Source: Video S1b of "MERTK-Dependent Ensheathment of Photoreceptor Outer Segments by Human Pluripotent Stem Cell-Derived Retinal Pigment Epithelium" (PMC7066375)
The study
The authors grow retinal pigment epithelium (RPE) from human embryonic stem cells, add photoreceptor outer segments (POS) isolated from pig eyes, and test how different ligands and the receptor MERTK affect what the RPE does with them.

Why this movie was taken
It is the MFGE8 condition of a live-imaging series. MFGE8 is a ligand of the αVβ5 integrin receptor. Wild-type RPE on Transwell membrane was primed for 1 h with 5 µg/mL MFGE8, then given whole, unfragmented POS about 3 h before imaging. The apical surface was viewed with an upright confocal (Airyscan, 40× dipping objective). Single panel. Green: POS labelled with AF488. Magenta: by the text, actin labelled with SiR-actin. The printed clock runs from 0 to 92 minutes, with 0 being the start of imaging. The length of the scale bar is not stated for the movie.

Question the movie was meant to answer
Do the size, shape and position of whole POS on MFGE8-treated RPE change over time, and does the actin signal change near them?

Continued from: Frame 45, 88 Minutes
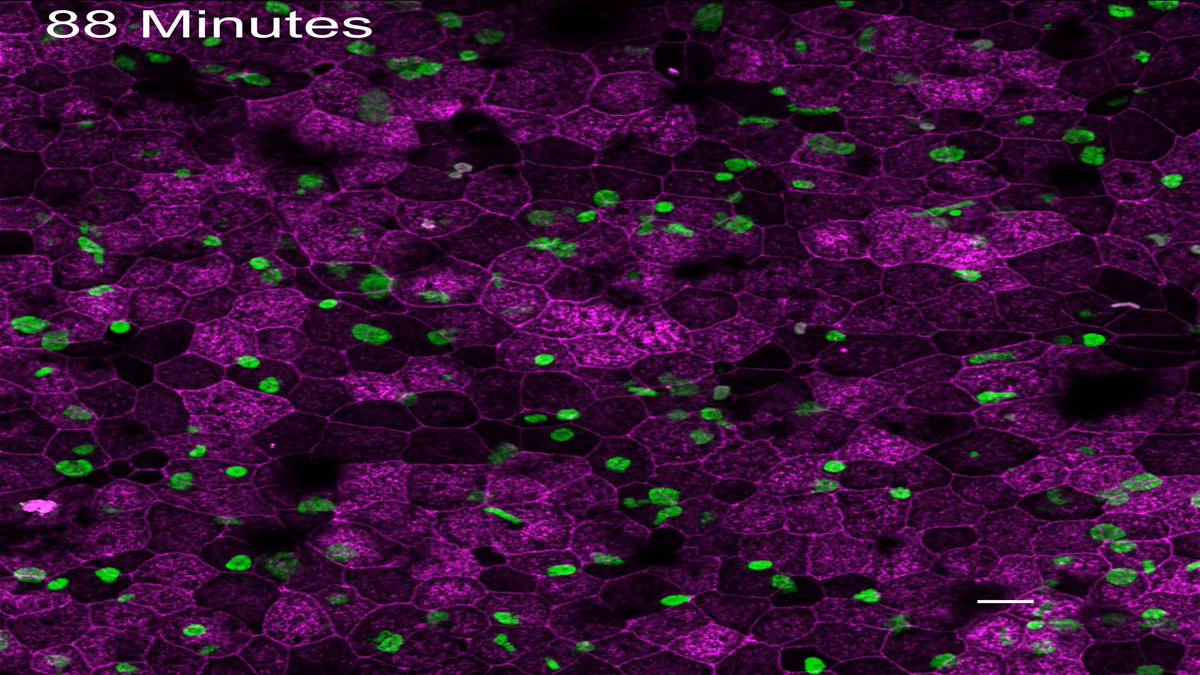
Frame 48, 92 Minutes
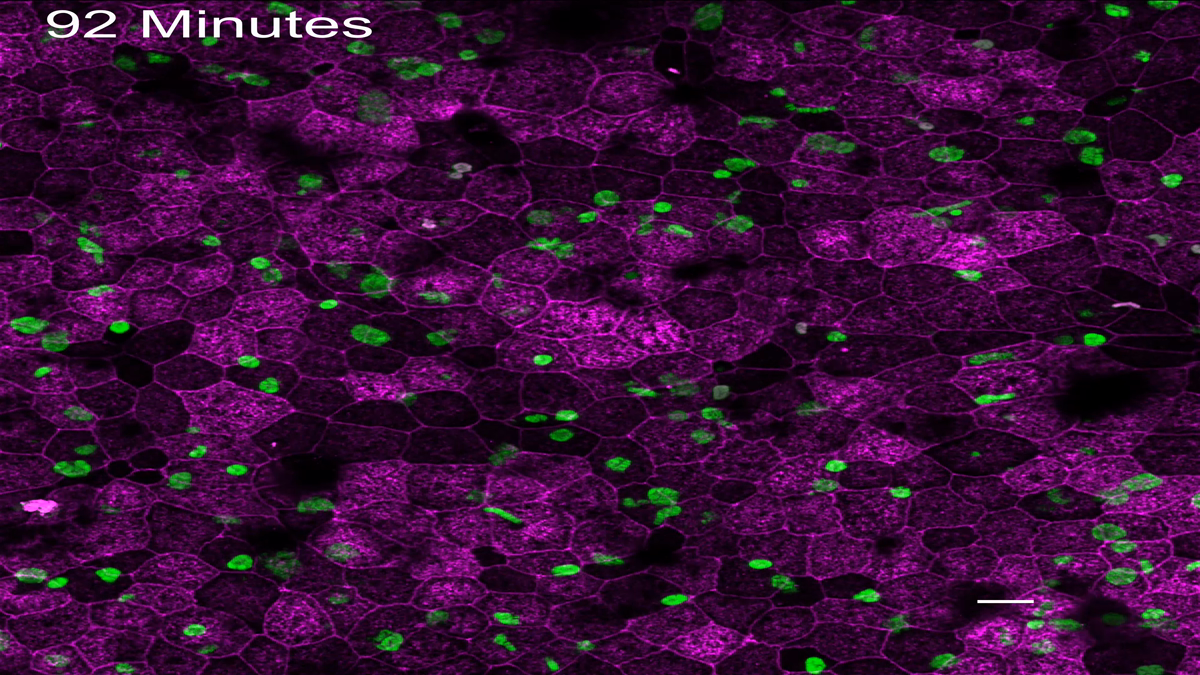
The RPE ends the recording still holding its POS: over these last four minutes nearly every POS keeps its place and outline, the double-labelled body stays beside its bright neighbour, and the rod remains tilted. The exception is the head-and-tail POS, which drops onto the two small bodies beneath it; by 92 minutes they can no longer be seen separately. They are probably covered or out of the plane, and being swallowed cannot be told from being hidden.

One soft-edged dark patch deepens across several cells near a POS-rich group, crossing their borders without displacing them. Something drifting above the monolayer and blocking light probably caused it, since losing apical actin along such a boundary-crossing shape would be odd; a local focus change is possible. Some of the dark gaps I first attributed to focus could therefore be shadows too.

Across 92 minutes, the sequence fits MFGE8–αVβ5 tethering of whole POS, with loose bodies rolling, tipping or pivoting and no resolvable biting. One small POS in an actin-edged hollow is a possible slow uptake. In other work, rat RPE that had bound POS with MFGE8 but lacked a MERTK ligand formed few actin cups (PMC8394172). With one optical plane, this movie alone cannot assign the cause to MFGE8 or exclude slow or earlier uptake.

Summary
RPE clears outer segments by binding them apically, then engulfing them. In other work, MFGE8 bridges POS to αVβ5 integrin, while ligand-activated MERTK drives actin remodelling (PMC7691529, PMC8394172). Here the RPE mainly holds whole POS, with no resolvable biting. At 0 minutes, about three hours after feeding, an intact monolayer already carries well over a hundred AF488-labelled POS, and most keep their place and outline to 92 minutes while dimming slowly, as bleaching would cause. A minority are loosely held. One of a touching pair rolls around its fixed partner and over a cell border by 8 minutes, is probably several POS diameters away by 16, then settles. A rod tilts by 28 minutes, lies flat by 40 and tilts again by 64, as if tethered at one end. A compact POS becomes a head with a tail by 28 minutes, probably by tipping flat, and by 92 lies over two small bodies. A body positive for AF488 and SiR-actin appears by 36 minutes, rocks until about 48, then stays. At 84 minutes a free POS probably passes without being caught. SiR-actin shows closed junctional belts and no new ring at most POS; one small POS acquires an actin-edged hollow from about 36 minutes and dims.

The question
The movie answers partly. Position is clearest: most POS stay on the same cells, with exceptions at 4–20 minutes (the wandering POS), 28–64 (the pivoting rod) and 36–52 (the double-labelled body). Size and shape mostly persist, and compact outlines are as common at the end as at the start. The head-and-tail change from 20 to 28 minutes is the largest; with no loss of AF488 signal as it lengthens, tipping explains it better than fragmentation. SiR-actin on average does not rise around POS; the hollow is the exception, and brief or small cups could escape one plane sampled every four minutes. Bound and internalized POS cannot be separated, and uptake before imaging is unseen. The study's companion recordings give context: POS on serum-treated wild-type RPE are ragged, with about half of the labelled pieces small, and one breaks into small bodies beside strong SiR-actin within an hour, whereas POS on serum-treated MERTK-mutant RPE stay compact, as here. That fits MFGE8 supporting binding without the MERTK-dependent step, but these are single recordings and none is an untreated control.

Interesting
First, the rod pivots reversibly about one nearly fixed end, so its binding sites may be clustered there, perhaps where phosphatidylserine is exposed. The pivot is fairly certain, the cause a guess. Labelling phosphatidylserine and β5 integrin, then blocking αVβ5, would test it.

Second, the body first seen at 36 minutes already carries SiR-actin, which travels with it. Some POS probably bring actin or absorb dye, so overlap need not mean a phagocytic cup; confidence is moderate. Imaging POS with SiR-actin without cells, or using RPE expressing a genetically encoded actin reporter, would separate particle from host signal.

Third, one small POS loses most of the SiR-actin over it between 28 and 48 minutes, sits in an actin-edged hollow to the end, and loses AF488 signal faster than most. The change is clear; slow uptake is one reading, and a local change in height or tilt is another. Z-stacks, with a surface-only POS label added at the end, would show whether it went inside and whether MFGE8 alone permits occasional engulfment.

